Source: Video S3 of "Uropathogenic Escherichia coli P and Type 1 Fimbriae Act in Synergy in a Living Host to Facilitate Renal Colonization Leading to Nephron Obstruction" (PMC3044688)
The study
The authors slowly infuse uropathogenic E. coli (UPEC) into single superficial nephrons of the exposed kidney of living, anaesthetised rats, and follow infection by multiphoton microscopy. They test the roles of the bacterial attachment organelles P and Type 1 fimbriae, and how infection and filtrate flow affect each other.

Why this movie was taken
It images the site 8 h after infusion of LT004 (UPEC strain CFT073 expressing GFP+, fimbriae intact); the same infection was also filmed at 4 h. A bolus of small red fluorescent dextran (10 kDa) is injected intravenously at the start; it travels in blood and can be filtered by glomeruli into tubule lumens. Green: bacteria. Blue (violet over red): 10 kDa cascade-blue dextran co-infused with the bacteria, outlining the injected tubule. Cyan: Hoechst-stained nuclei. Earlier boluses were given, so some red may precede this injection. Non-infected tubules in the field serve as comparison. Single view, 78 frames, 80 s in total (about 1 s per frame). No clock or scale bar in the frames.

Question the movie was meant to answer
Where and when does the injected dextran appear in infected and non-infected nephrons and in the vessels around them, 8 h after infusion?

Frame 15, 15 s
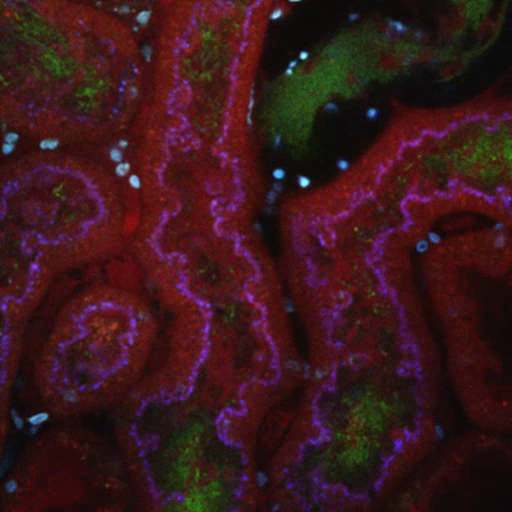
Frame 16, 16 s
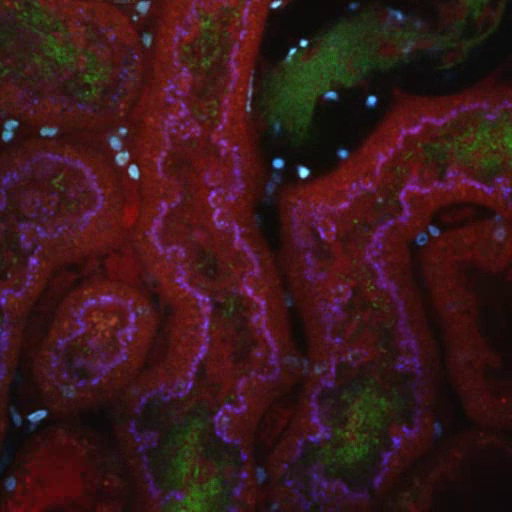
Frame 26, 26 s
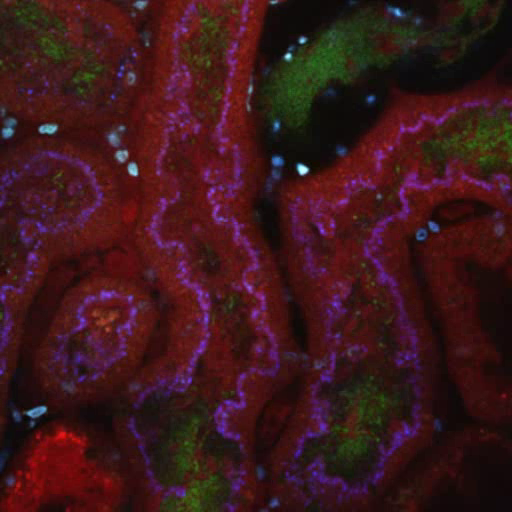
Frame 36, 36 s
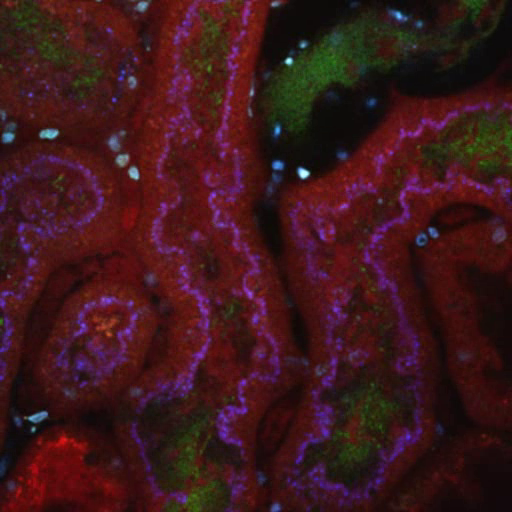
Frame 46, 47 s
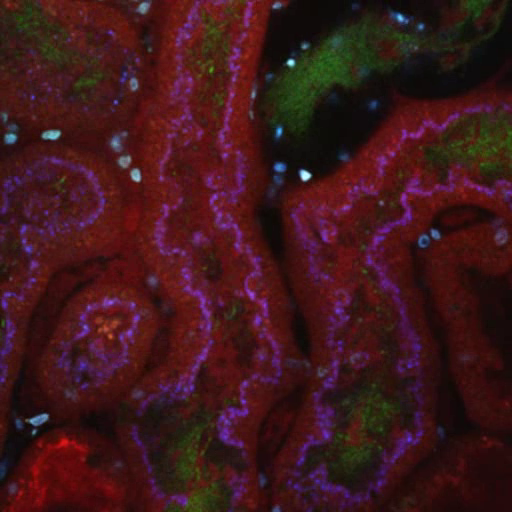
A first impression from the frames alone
Tubules receive filtrate although no vessel beside them shows the bolus. Frames: both uninfected-looking lumens fill, yet the visible spaces along their own walls do not brighten, just as around the infected loops. Established knowledge: peritubular capillaries are fed by efferent blood, but a tubule's neighbouring capillaries need not come from its own glomerulus. Inference: glomerular filtration and local capillary perfusion may be uncoupled here, so vascular failure may extend into the territory of still-working nephrons. Such tubules could be receiving filtrate while starved of local blood, an early stage of spread that the infected/uninfected comparison hides.

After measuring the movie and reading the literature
Still-filtering tubules beside vessels that show no flow
Eight hours into a local kidney infection, two neighbouring uninfected tubules still receive freshly filtered dye, one fast and one late and slowly, while none of the spaces seen beside them shows a pulse of dye-filled blood; the paper already reports that local vessels shut down while neighbours keep filtering.

What cannot be tested comes first. To say that filtration and local blood flow are uncoupled, one must know that the dark spaces are vessels, see the whole circumference and depth of each tubule, and have a plasma-only dye, an oxygen measure and sham animals. This movie offers none of these.

Within those limits the observation holds. Eight hours after infection of one nephron, 2 of 2 uninfected lumens at the lower edge fill with fresh dye, while 0 of 3 measured spaces beside them show a pulse. Tissue movement of over 30 pixels was removed first. The three spaces change by only 1.0-1.5 grey levels when a pulse is expected, and an added test pulse would be seen at about 3. In the 4 h movie, 8 of 8 capillary regions rise by 56-138, about ten frames before the lumens fill. The two tubules differ: the lower-left reaches half-rise at frame 17, the lower-right only at frame 59, with a slow ramp.

Several measurements go against a simple reading. The three spaces do gain 6-8 levels later, in red only. This gain fades with distance around the right lumen, but on the left it is flat beyond about 20 pixels. Slow leak, residual flow, uptake or scattered light could each explain it. Three of ten S3 spaces, none of them beside the filling lumens, show small early rises of 2.6-4.5 levels. The test for stagnant blood is weak, because controls do not separate cleanly.

So regional loss of superficial capillary flow reaching the near side of these two tubules is the best reading, at about 60%. That the tubules are starved of blood, or that failure is spreading, is inference: perfused capillaries may lie on their unseen sides or deeper, or the spaces may be swollen interstitium.

The authors already report the main point for this movie: peritubular flow shut down, infected nephron obstructed, uninfected neighbours still filtering, with barrier breakdown in those neighbours that they link to likely ischaemic injury. Their Fig. 5C-D shows and plots the lower-left tubule, and no vessel is plotted. Elsewhere they note that glomerular flow outlasts peritubular flow. A review describes the two capillary beds in series and the possibility of tubule-vessel uncoupling, and in cisplatin injury capillary failure precedes blood markers of lost filtration.

What remains new is small: the measured absence of a pulse in three spaces touching the filtering tubules, and one unplotted tubule that fills about 43 seconds late. That delay may mark a failing border nephron or just a later tubule segment. A wider, deeper field with a plasma-only dye would decide.

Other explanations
1) Capillaries on unseen sides or deeper planes perfuse these tubules: about 45%, compatible with the main explanation but defeats 'starved of local blood'. For: only upper arcs visible; filtration intact; S2 shows dense capillaries between uninfected tubules. Against: no pulse in what is visible.
2) The dark adjacent spaces are swollen interstitium, not vessels: about 30%. For: very low red, no red-cell shadows, nuclei at the edge. Against: similar spaces in S2 are mostly capillary.
3) Very slow residual flow, or dye leaking from lumens or elsewhere, rather than complete stop: about 25%. For: the late red-only gain of 6-8 levels. In the lower-right triangle it comes after frame 42, with that lumen (22.7 at frames 34-42, 28.9 at 70-78), and in the lower-left top space it mostly precedes frame 42, after that lumen fills. Against slow flow: no early pulse. Scattered or out-of-focus red light from the bright lumens and epithelial uptake also fit and were not separated.
4) The pulse came before frame 1 or was too weak: about 7%. Against: sharp lower-left front from frames 14-15; in S2 capillary half-rise precedes lumen half-rise by about 10 frames, so the pulse is expected near frames 5-9; detection limit about 3 levels.
5) Motion or compression hides it: under 5%; the limits above were obtained on registered data. Compression could flatten very small changes.
6) Lower-right delay: a later segment, slower filtration, or slower flow in a partly failing nephron; not separable. Bright apical granules lean towards proximal tubule.

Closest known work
Nearest: PMC3044688 (source, opened). Same movie and same facts: peritubular shutdown, neighbours still filter, likely ischaemic injury to uninfected neighbours; also, in Bowman's capsule infections, glomerular flow outlasts peritubular flow by hours. Left as new: the measurement of the spaces touching the uninfected tubules, and the late, slow lower-right tubule.
PMC12128961 (opened, passages): cisplatin injury in mice; peritubular perfusion defects around S1 segments precede rises in BUN and cystatin C. Same order of events; different cause, no infection, no single-nephron comparison in the passages read.
PMC13673365 (opened, passages): review; glomerular and peritubular beds in series, heterogeneous perfusion, 'tubulo-vascular uncoupling'. General framework only.
PMC8210690 (opened, but my search words matched nothing; effectively abstract only): method for timing filtered dye.
Not opened: Melican et al., the source's reference 20 (clotting and stopped peritubular flow, oxygen falling to 0), not found by search; known only through the source.

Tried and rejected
Whole-frame phase correlation and a bounded search misaligned early frames; replaced by sequential registration, correlations 0.80-0.94. Unaligned texture-stasis test did not discriminate; the aligned version is only weak support because an S2 tissue control also decorrelates and one S2 capillary does not. 'Spaces do not brighten' rejected as worded: they gain 6-8 red levels late. My earlier statement that this gain falls with distance from both lumens is narrowed: clear on the right, flat beyond about 20 px on the left. General brightness change rejected as its cause because green and blue do not rise. Nine literature searches did not find this border-nephron state; they cover open titles and abstracts only.

